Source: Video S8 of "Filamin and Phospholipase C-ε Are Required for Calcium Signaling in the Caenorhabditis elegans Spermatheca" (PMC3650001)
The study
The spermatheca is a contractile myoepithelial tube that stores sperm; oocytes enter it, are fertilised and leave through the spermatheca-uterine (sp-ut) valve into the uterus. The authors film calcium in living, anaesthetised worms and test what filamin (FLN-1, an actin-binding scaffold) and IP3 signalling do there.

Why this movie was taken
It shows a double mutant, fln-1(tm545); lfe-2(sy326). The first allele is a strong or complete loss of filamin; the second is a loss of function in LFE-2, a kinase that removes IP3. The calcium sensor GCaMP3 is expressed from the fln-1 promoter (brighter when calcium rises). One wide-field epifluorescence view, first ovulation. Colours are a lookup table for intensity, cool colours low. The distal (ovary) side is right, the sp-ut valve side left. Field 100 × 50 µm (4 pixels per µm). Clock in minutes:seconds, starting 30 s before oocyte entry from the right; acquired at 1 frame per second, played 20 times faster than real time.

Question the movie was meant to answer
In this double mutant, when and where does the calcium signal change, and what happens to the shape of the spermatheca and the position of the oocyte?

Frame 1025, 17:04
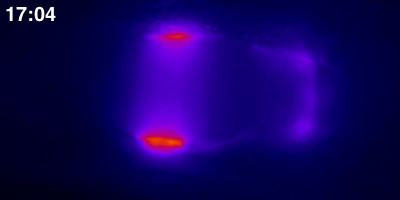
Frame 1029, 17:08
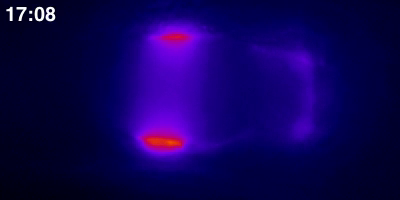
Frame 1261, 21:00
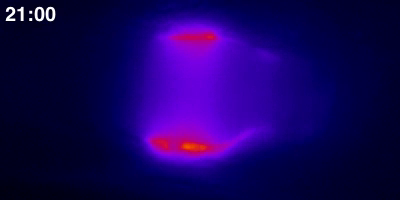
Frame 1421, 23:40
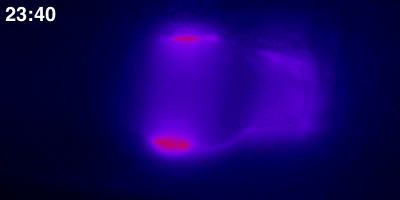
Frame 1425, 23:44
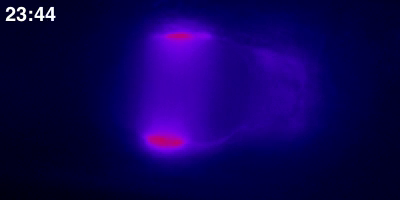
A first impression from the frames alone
After relaxing, the spermatheca restarts with calcium waves that mostly run backwards, from valve side to neck. Seen: in early pulses (02:44, 03:24, 03:56) the valve-side cells peak last, and the 15:00 pulse also runs neck to valve about 15 s apart. From 18:36 most pulses begin valve-side and reach the neck about 4-8 s later; one (19:32) is nearly simultaneous. At 21:00 and 22:00 the valve-side flanks are already bright while the neck is dim, and by 21:08 the whole bag is lit. Established: wild-type waves sweep toward the valve. Inference: the pacemaker site is not fixed. It may follow the most stretched or most IP3-rich cells, which after stalled exit would be the cuff around the retained embryo. A reversed wave would press contents toward the ovary and could itself help keep the embryo trapped. The displayed clock advances in 4 s steps, so each delay is only one or two steps; the repeated order is stronger evidence than any single lag.

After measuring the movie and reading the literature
Three late calcium waves run backwards
In one mutant worm whose embryo was stuck half-way out of the sperm-storage tube, three of eight late calcium pulses clearly started near the exit and spread back towards the ovary, the reverse of the normal direction, while the other five ran forwards, were nearly simultaneous or started at both ends.

First, what limits the claim: this is one animal and eight pulses, sampled every 4 s, and no clear repeat was found. The closest comparison, the filamin/IP3-receptor double mutant, stops and restarts in the same way, yet 14 of its 15 restart pulses are distal-first.

The spermatheca normally empties with calcium waves that start at the neck and reach the valve end about 8 s later (Fig. 2). In this filamin/IP3-kinase double mutant the embryo stalls half-way out, the tissue falls quiet, and at 18:36 it pulses again. The first reader saw most of those pulses run backwards.

Three of eight clearly do. At 18:44, 21:08 and 22:08 the valve-side flank rises about 3 s before the distal bag and 4-7 s before the neck. The sign holds on both flanks and at every level from 20 to 80%, although 22:08 is weaker: its lag shrinks with level and cross-correlation nearly removes it. Two pulses (20:04, 20:28) light the bag together with only the neck late, two (19:12, 19:32) run forwards, and 23:24 starts at two sites. Motion is an unlikely cause: calcium-insensitive GFP fluctuates 1.5-3.2%, these bands 13-43%. The same measurement gives the expected distal-first order in all five wild-type pulses checked.

The proposed contrast with the early phase needs correcting. At 3:24 and 3:56 the cuff by the valve is last, as the reader said, but mid-bag cells on the bottom wall already precede the distal bag by 4-5 s; the top wall shows little. There is no clean switch from a neck pacemaker to a cuff pacemaker.

In the filamin single mutant the last four pulses lean mid-bag-first by 0.7-2.5 s, less than one frame, and only two hold clearly at every level.

What is seen is a leading site that changes from pulse to pulse. Why it changes is untested. I favour coupled oscillating cells in which whichever region is ready first leads; the paper says every spermathecal cell appears able to pulse by itself. Valve-side lead grew with the preceding interval here (n=7, rho 0.83, post hoc), but two pulses after long gaps break that rule. That a reversed wave holds the embryo in is unsupported: the valve-side intensity edge moves alike in forward and reversed pulses.

The paper plots these pulses (Fig. 6B, 6B') without comment on direction in what I read. It reports lost direction after gap-junction loss, and direction reversal is known in lymphatic vessels. This is a modest new case of a known kind.

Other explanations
1. PACEMAKER MOVES to the stretched or IP3-rich cuff round the embryo (first reader; about 20%). For: earliest region at 21:08 and 22:08 (x about 160-175) overlaps the tonically bright cuff. Against: forward pulses inside the same bout; mid-bag lead at 3:24/3:56; S7 has a similar bright cuff yet restarts distal-first in 14 of 15. Stretch and IP3 were not measured.

2. MOTION, SCATTER OR DISPLAY ARTEFACT (about 15%). Against: calcium-insensitive GFP fluctuates 1.5-3.2% per band, S8 bands 13-43%; forward and reversed pulses occur minutes apart in one geometry; in wild type the same mid-bag measurement with equally weak amplitudes (3-11) comes out distal-first in 5 of 5. For: wide-field view, 4 s sampling, and no GFP movie of a large late contraction.

3. HIGHER VALVE-SIDE BASELINE (below 5%). Each band uses its own trough and peak and the sign holds from 20 to 80%. A slow pre-rise does inflate the lag at 22:08 and 23:24.

4. REVERSED WAVES TRAP THE EMBRYO. Not supported: the valve-side intensity edge shifts 2-4.5 um ovary-ward and back in forward and reversed pulses alike; the embryo itself is not visible.

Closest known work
NEAREST: PMC3650001 (opened; source). Same: direction can be lost (inx-12 loss: asynchronous, non-directional) and each cell can pulse by itself. Differs: no coordinated reversed wave in animals with inx-12 intact.
PMC7444582 (opened; passages): kin-1(RNAi) has extra proximal calcium coinciding with retrograde embryo movement; kin-2(RNAi) waves run distal-to-proximal although embryos stay in. Differs: no reversed wave timing; other genes.
PMC12148206 (opened; passages): in isolated rat lymphatics the contraction wave starts at either end, and outflow pressure promotes retrograde conduction. Same kind of conditional pacemaker in a contractile tube; different tissue.
PMC12645292 and PMC7340503 (opened; passages): spermatheca GCaMP kymographs or movies; no reversal in those passages.
LEFT AS NEW: pulse-to-pulse change of direction, including three coordinated valve-to-neck waves, in one fln-1; lfe-2 animal.

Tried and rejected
Cross-correlation of derivatives disagreed with half-rise at 22:08 (+0.5 against +2.9 s, bag), so lags were taken at five levels. Automatic pairing mis-timed some pulses (wild type 3:44, 5:14, 5:52; S7 24:45); fixed windows corrected S7 24:45 to -8.2 s and gave distal-first in wild type, except that the valve-side band at 5:14 did not rise in the window. Rejected: reversal shared by both IP3-raised doubles (S7 is distal-first in 14 of 15). Rejected: reversal begins only at 18:36. Rejected: long quiet always gives reversal (S7 23:10 and main 15:00 fail). Rejected: direction decides displacement of the valve-side edge. Checked and excluded: saturation, repeated frames, baseline offset.

